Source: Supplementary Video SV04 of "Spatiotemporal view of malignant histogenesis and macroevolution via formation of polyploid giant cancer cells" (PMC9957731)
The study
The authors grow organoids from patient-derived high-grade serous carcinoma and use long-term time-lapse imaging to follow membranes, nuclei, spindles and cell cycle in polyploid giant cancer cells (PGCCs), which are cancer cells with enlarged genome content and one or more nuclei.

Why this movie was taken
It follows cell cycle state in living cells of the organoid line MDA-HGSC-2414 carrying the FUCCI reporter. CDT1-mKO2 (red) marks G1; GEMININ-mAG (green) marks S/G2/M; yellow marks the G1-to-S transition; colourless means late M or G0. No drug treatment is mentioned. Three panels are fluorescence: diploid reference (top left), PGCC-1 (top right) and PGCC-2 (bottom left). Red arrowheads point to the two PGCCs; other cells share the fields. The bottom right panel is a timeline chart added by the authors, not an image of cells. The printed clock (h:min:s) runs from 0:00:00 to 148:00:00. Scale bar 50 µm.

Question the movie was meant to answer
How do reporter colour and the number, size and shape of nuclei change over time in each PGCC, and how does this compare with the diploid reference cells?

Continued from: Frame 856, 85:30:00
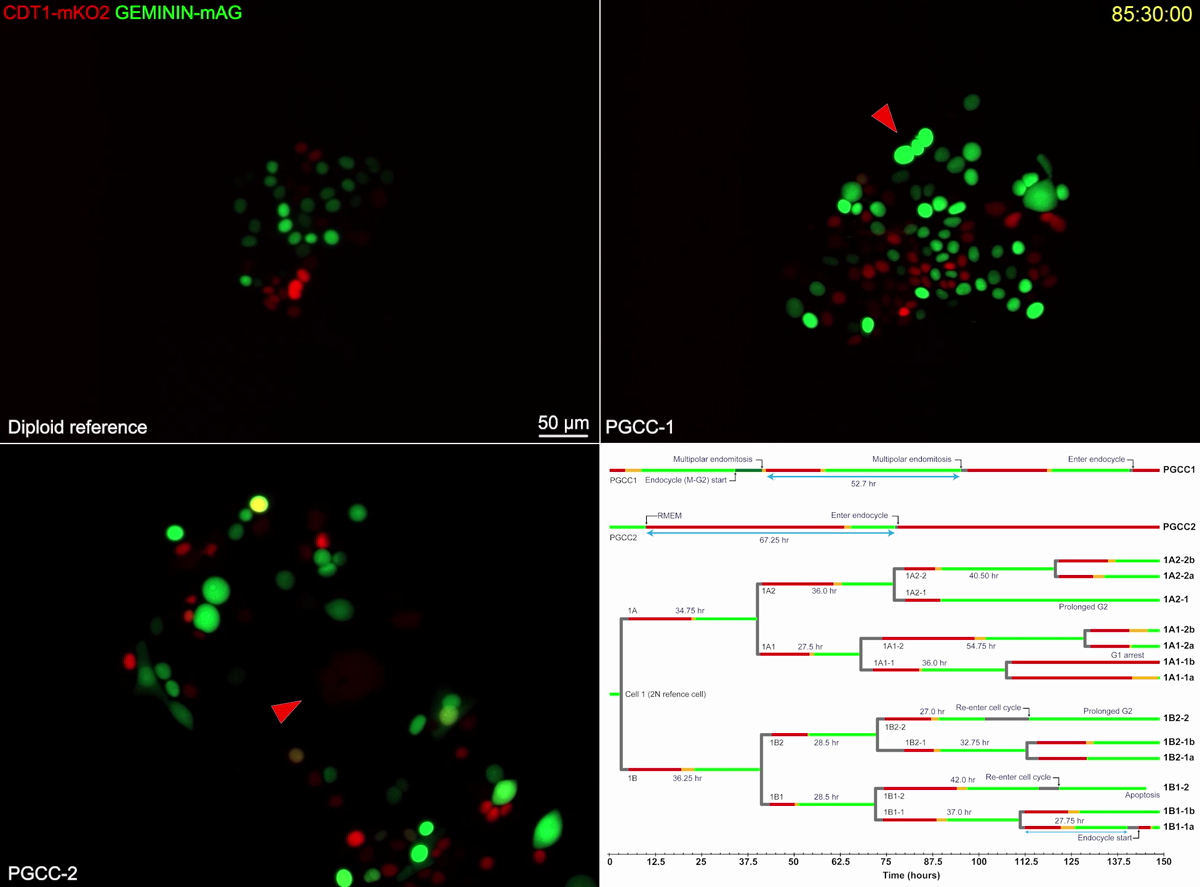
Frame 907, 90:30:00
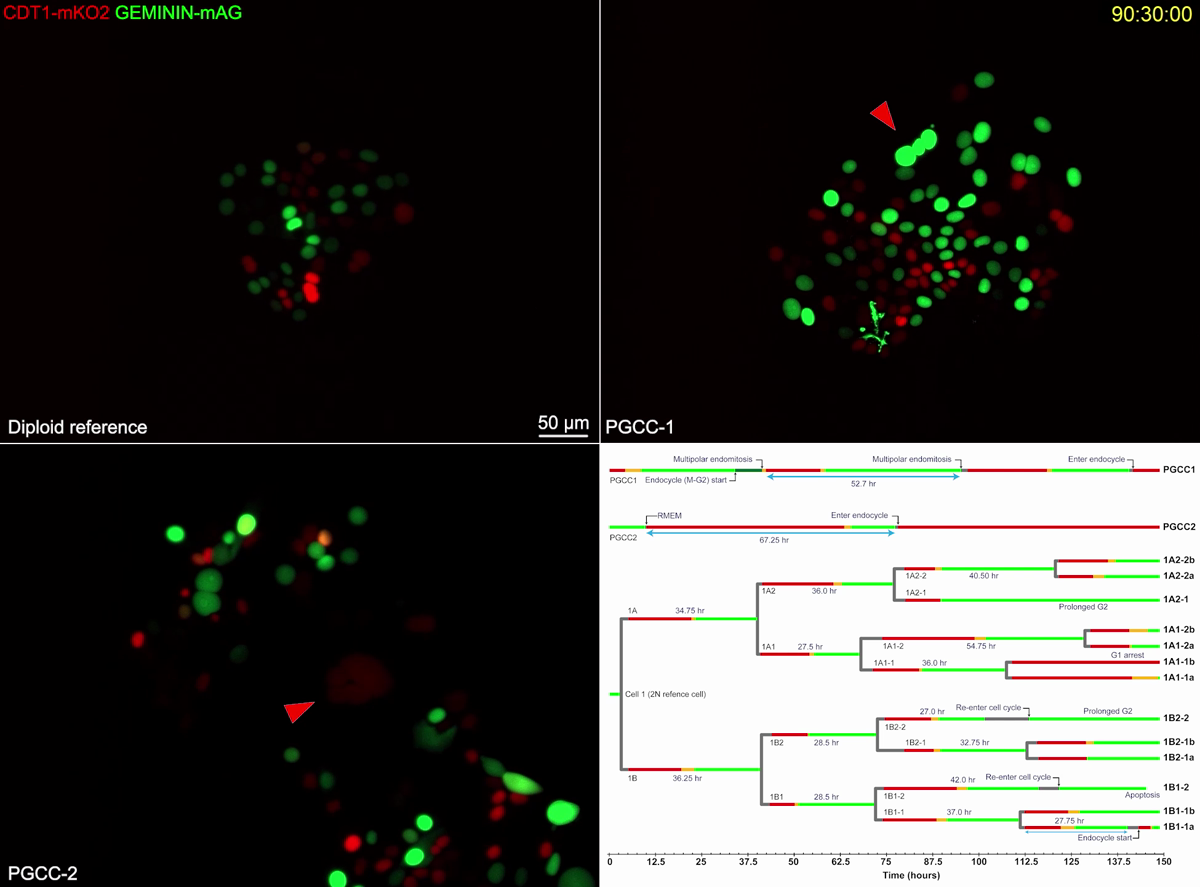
PGCC-2 consolidates its undivided G1 while PGCC-1 remains in S/G2/M, so the two giants are still out of phase. As PGCC-2's CDT1-mKO2 strengthens, the dark gap and the small nuclei beside the large one reappear, in the arrangement they had before geminin was lost. That is expected if the nuclear envelopes never opened, and it supports an endocycle over a hidden mitosis. The group now covers about 2,300 µm², more than during S/G2/M, as larger genomes or flattening would produce. PGCC-1 has kept geminin in three touching nuclei for about 30 h, now in a row with the smallest in the middle, still without envelope breakdown. It could be in slow replication or delayed in G2.

The large neighbour beside PGCC-1 with spread geminin loses it by 87:15, which supports mitotic entry followed by APC/C activity, although its daughters are not identifiable. Another geminin-rich cell at the organoid's lower margin takes a different course: it deforms by 87:45 and breaks into bright, scattering fragments from 88:45. Because its reporter persists, this is probably death during S/G2/M rather than mitotic exit.

The diploid organoid keeps small nuclei in mixed phases.

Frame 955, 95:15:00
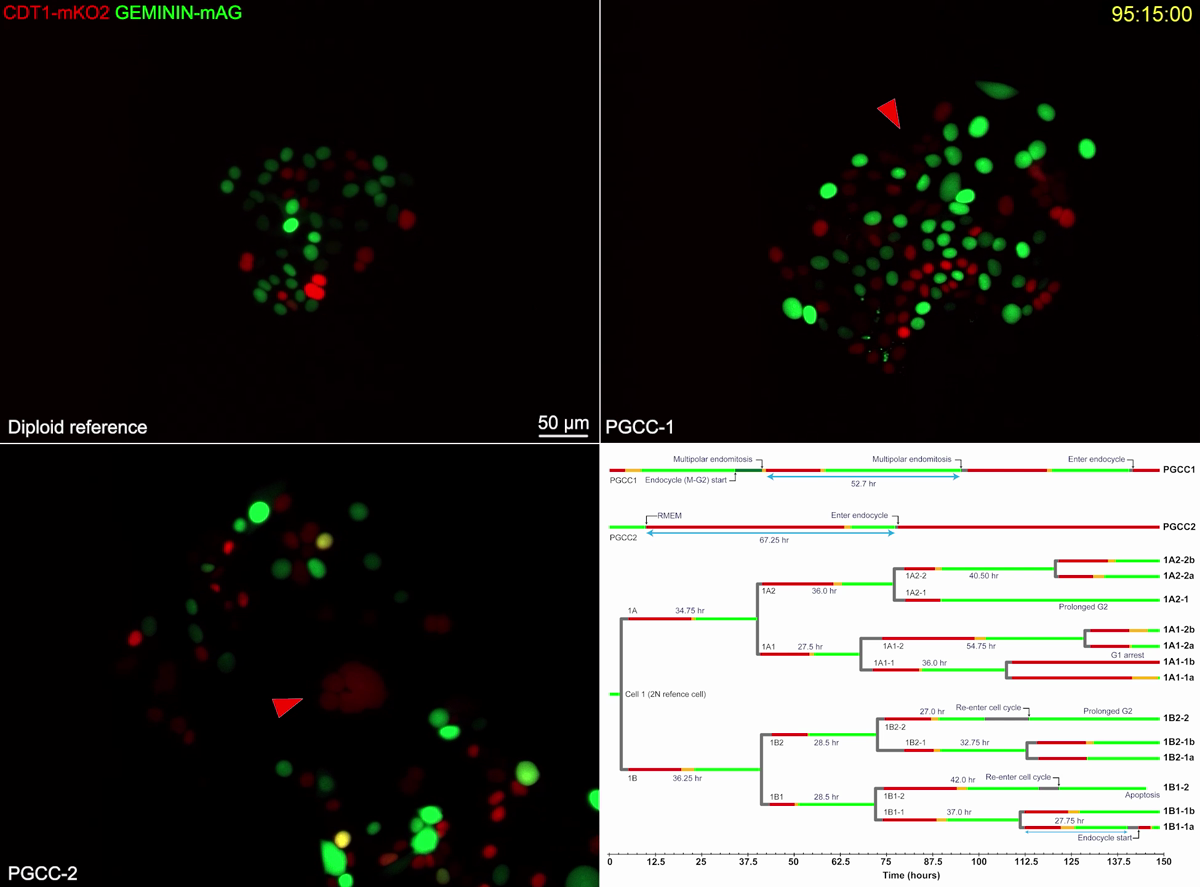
PGCC-1 enters its second visible mitosis, ending more than 30 h in S/G2/M. Its three nuclei crowd together by 91:30, and at 92:00 GEMININ-mAG leaks into the cytoplasm around still-bright nuclei. By 92:15 geminin fills a spindle-shaped cell roughly 90 µm long, confirming that all three nuclei share one cytoplasm. By 94:00 the cell has shortened to about 55 µm, as mitotic rounding would produce, with neighbouring nuclei curved around it. Geminin is gone by 94:15, which fits APC/C activation about 2 h after envelope breakdown. By 95:00–95:15 faint CDT1-mKO2 marks two groups of small bodies at opposite ends of the vacated area: three rounded ones and a short chain. The chromosomes have therefore probably been shared among many nuclei, in line with the authors' "Multipolar endomitosis", and death is unlikely. Whether the two groups belong to one cell or two daughters is still open, and spindle poles are not labelled.

PGCC-2 stays in G1, its CDT1 stronger, with the large nucleus and two round ones again clear, so they did not merge.

The fragmented neighbour of PGCC-1 disperses and fades, supporting death. The diploid organoid keeps small nuclei in mixed phases.

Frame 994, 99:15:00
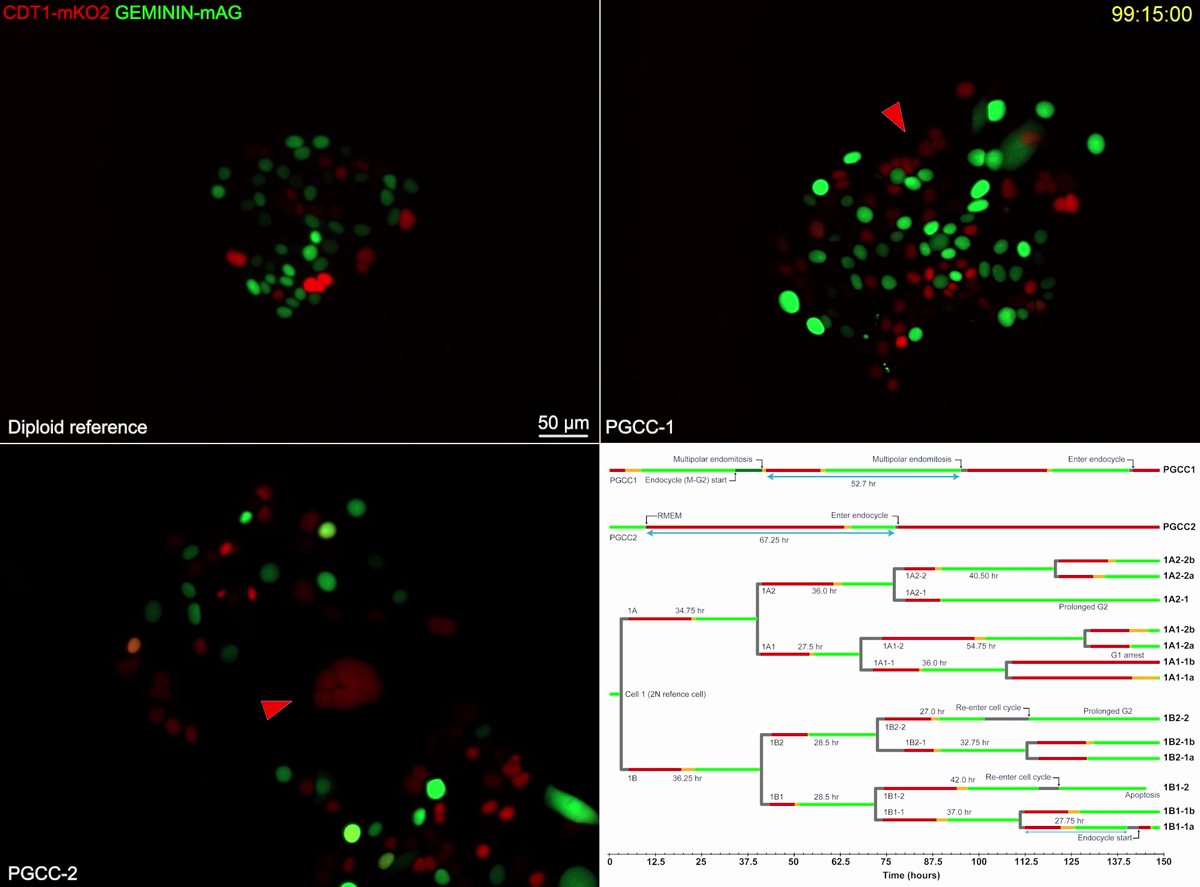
PGCC-1 survives its second mitosis and builds G1. CDT1-mKO2 strengthens in the two groups that formed where the rounded cell had cleared geminin: three rounded nuclei, and a curved chain of about four. By 99:15 the groups almost touch. More, smaller nuclei than the previous three fit chromosomes pulled to several poles and re-enclosed separately, in line with the authors' "Multipolar endomitosis". The initial gap between the groups could mean a cleavage furrow that formed and is now regressing, or two multinucleate daughters; without a membrane marker I cannot tell. Both groups brighten together, which leans toward one cytoplasm.

PGCC-2 stays in G1, its nuclei sharper and richer in CDT1, which further favours their having persisted through the endocycle.

Other large cells are also entering mitosis. Near PGCC-2, one geminin-rich pair gives way to a single elongated spread by 96:30 that is gone by 98:30, and another bright cell enlarges, then loses geminin between 98:30 and 99:15. Beside PGCC-1, a broad geminin spread appears by 99:15. The diploid organoid keeps small nuclei in mixed phases.

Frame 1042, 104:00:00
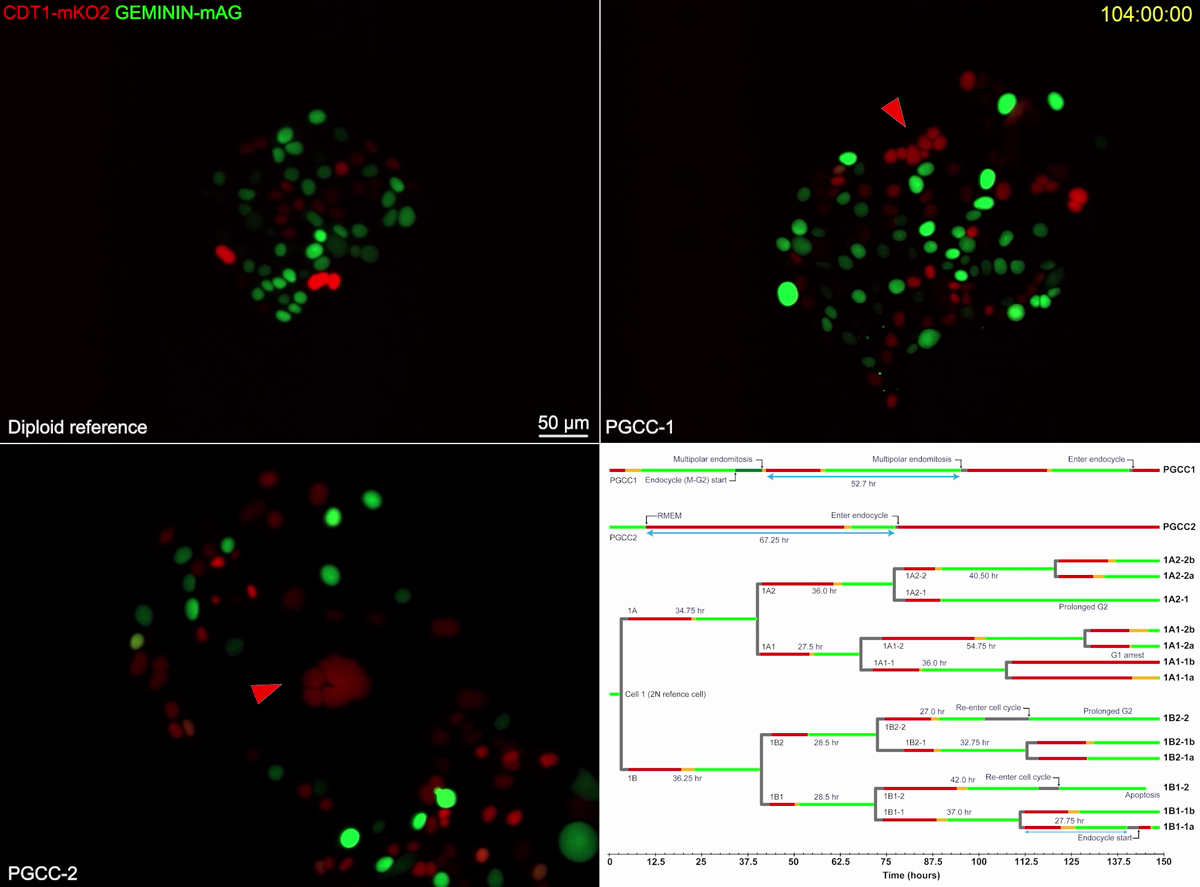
PGCC-1 consolidates G1 with many nuclei after its second mitosis. By about 100:15 its two nuclear groups have met, and CDT1-mKO2 strengthens together in one curved chain of about seven touching nuclei of unequal size, most roughly 12 µm across. This supports intact, importing nuclei rather than death. Their renewed contact and synchrony favour one shared cytoplasm, perhaps after a cleavage furrow regressed. Without a membrane marker, adhering daughters remain possible.

Nearby cells provide a useful contrast. Of two large geminin-rich bodies at the organoid margin, the lower spreads its reporter by 101:30, is rounded at 102:30 and has lost it by 103:00, while the upper stays unchanged, so they are probably separate cells. The broad geminin spread beside PGCC-1 clears by 101:30, consistent with APC/C activation, but its outcome is unclear.

PGCC-2 stays in G1, with the gap between its CDT1-rich nuclei still open, so they have not fused into one smooth nucleus. Its yellow-state neighbours become geminin-dominated, completing S-phase entry. The diploid organoid keeps small nuclei, mostly in S/G2/M, plus a persistent CDT1-high group.

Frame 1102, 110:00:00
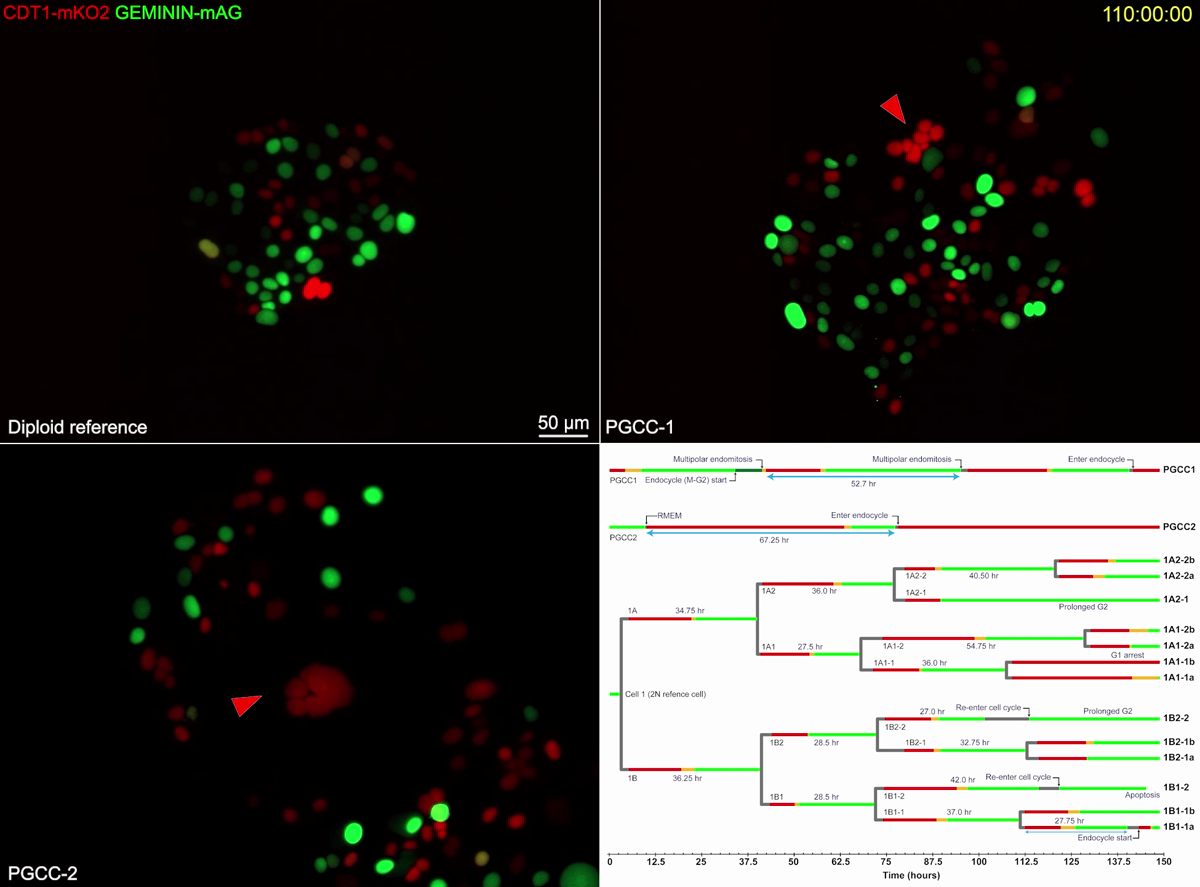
Both PGCCs remain in G1, building nuclear CDT1-mKO2 without visible geminin. PGCC-1's chain draws into a tighter cluster of about seven nuclei that brighten together. Their sustained contact and synchrony further favour one multinucleate cell, though its membrane remains unseen. It has now spent about as long in G1 as after its first endomitosis (roughly 15 h), so the extra nuclei have not yet hastened S-phase entry. PGCC-2, about 32 h into G1, keeps its large curved nucleus and two round ones around a dark gap; its endocycle has not reunited them.

The diploid organoid shows both ends of the cycle. One CDT1-high cell gains geminin from about 107:00 and carries both reporters by 110:00, entering S phase, while the adjacent CDT1-high group stays in G1. At its upper edge, another cell spreads geminin at 107:00–108:00 and loses it by 109:00. Beside PGCC-1, a neighbour's geminin spread elongates at 108:00, shortens at 109:00 and clears by 110:00. Both fit envelope breakdown, then APC/C activation, but daughters are not identifiable.

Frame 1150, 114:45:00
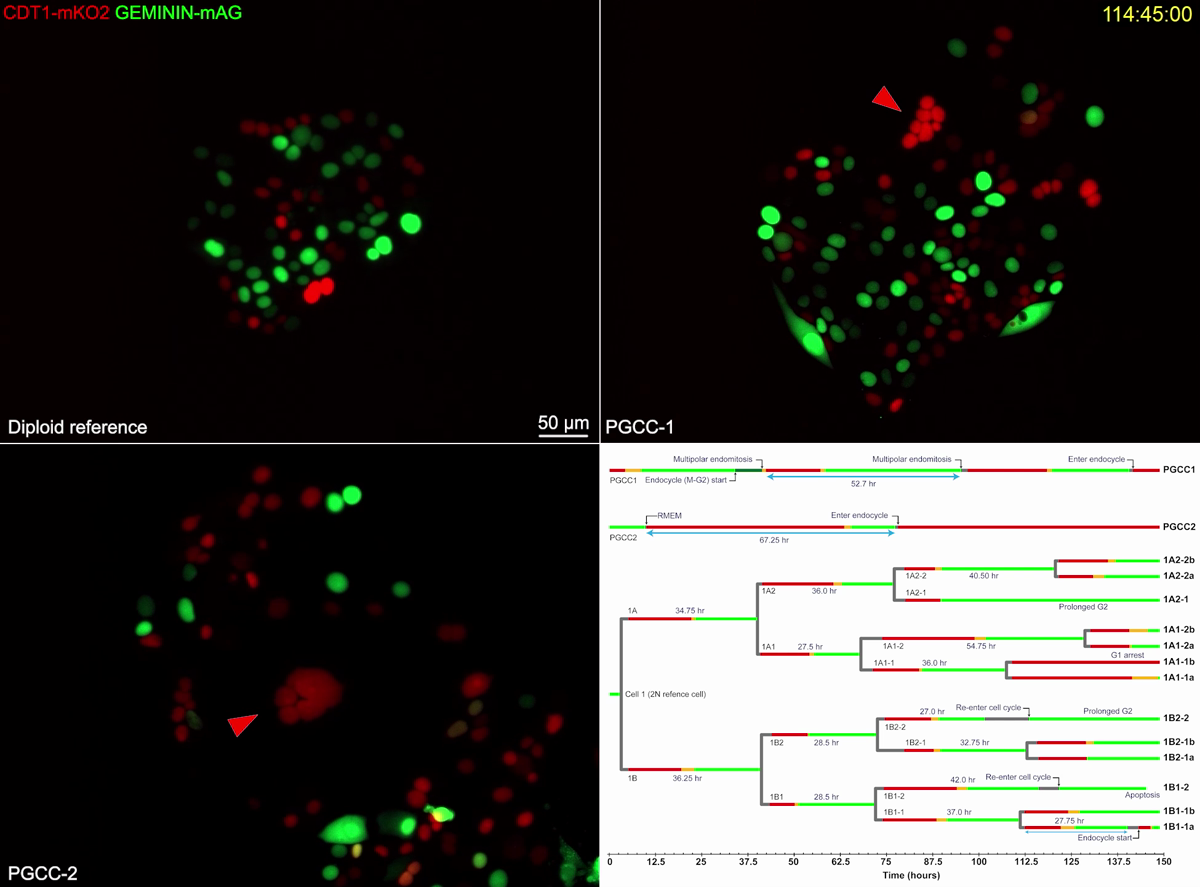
Both PGCCs stay in G1, with CDT1-mKO2 high and no visible geminin. PGCC-1's cluster now resolves into about seven tightly packed nuclei, six large and one small, all CDT1-rich, which further favours separate nuclei under shared cell cycle control. Together they cover about 1,200 µm², against about 190 µm² for the two nuclei at the start, so nuclear growth as well as number marks this cell as giant. Its G1, about 20 h so far, has outlasted the roughly 15 h after its first endomitosis, so extra nuclei have not hastened S-phase entry. PGCC-2, about 37 h into G1, keeps its nuclei.

Two large neighbours of PGCC-1 are probably entering mitosis. In one, geminin starts leaking from a still-bright nucleus at about 113:30 and by 114:45 outlines a spindle-shaped cell about 95 µm long, so its envelope is becoming permeable before rounding. In the other, two touching nuclei give way to one geminin-filled body, implying a binucleate cell; its dark patches could be chromosomes or vacuoles. A cell near PGCC-2 also spreads geminin by about 113:00 and still holds it more than 1.5 h later.

The diploid organoid's dual-reporter cell becomes geminin-dominated, completing S-phase entry, while the CDT1-high group remains in G1.

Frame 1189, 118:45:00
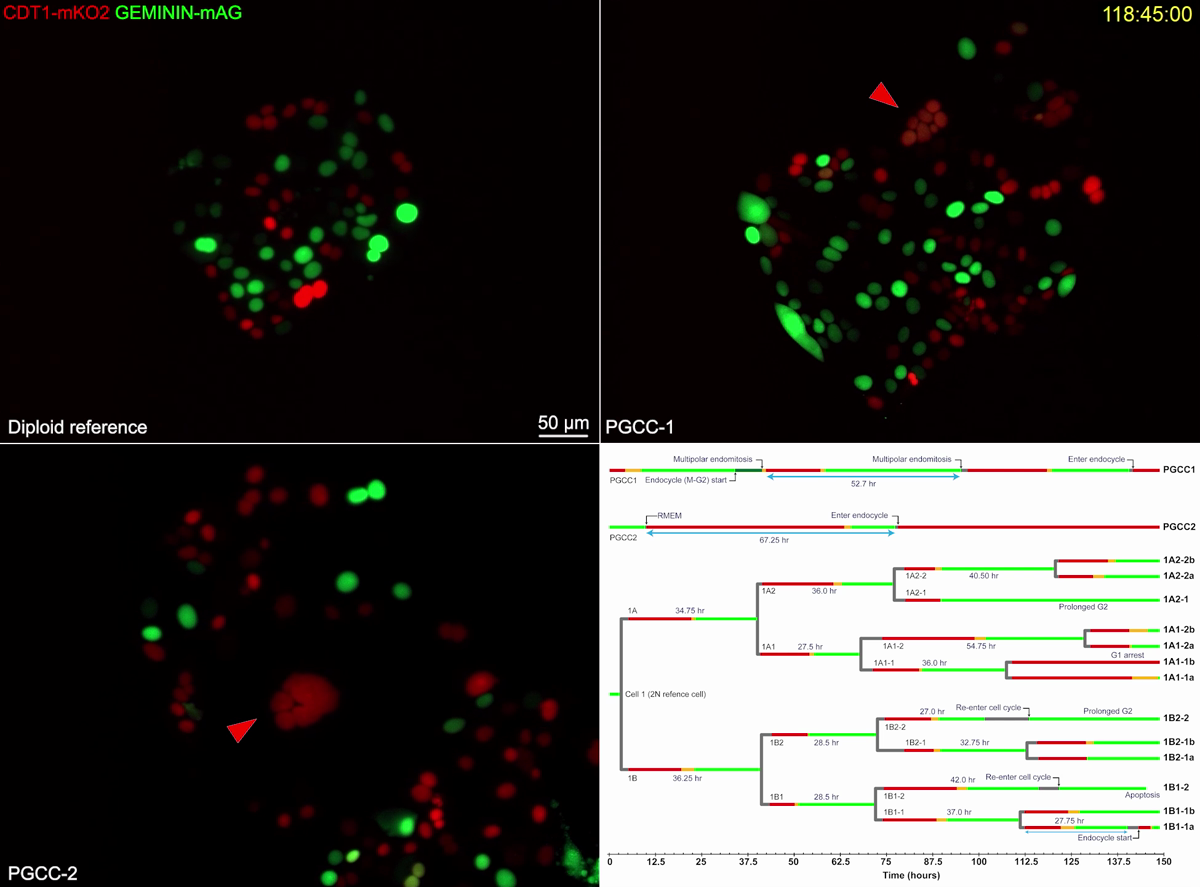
PGCC-1 begins entering S phase about 24 h after geminin cleared in its second mitosis, against about 15 h after its first. CDT1-mKO2 dims across all seven or so nuclei from about 117:30, and by 118:45 they have a weak dual-reporter signal. Neighbouring G1 nuclei stay bright, so this fits CDT1 degradation as geminin begins to accumulate. The synchrony further supports one shared cytoplasm, with the nuclei still separate. PGCC-2, about 41 h into G1, keeps its CDT1-rich nuclei.

Large neighbours move through mitosis at different speeds. Beside PGCC-1, the probable binucleate cell clears geminin between 116:30 and 117:30, whereas the spindle-shaped cell shortens to about 70 µm but still holds geminin after 5 h, perhaps delayed by the spindle checkpoint. One of a marginal pair spreads geminin at 118:45 while its partner stays nuclear, indicating separate cells. The mitotic cell near PGCC-2 clears geminin by 116:30, about 3 h after spreading; daughters remain unidentifiable. The diploid organoid keeps small nuclei in mixed phases.

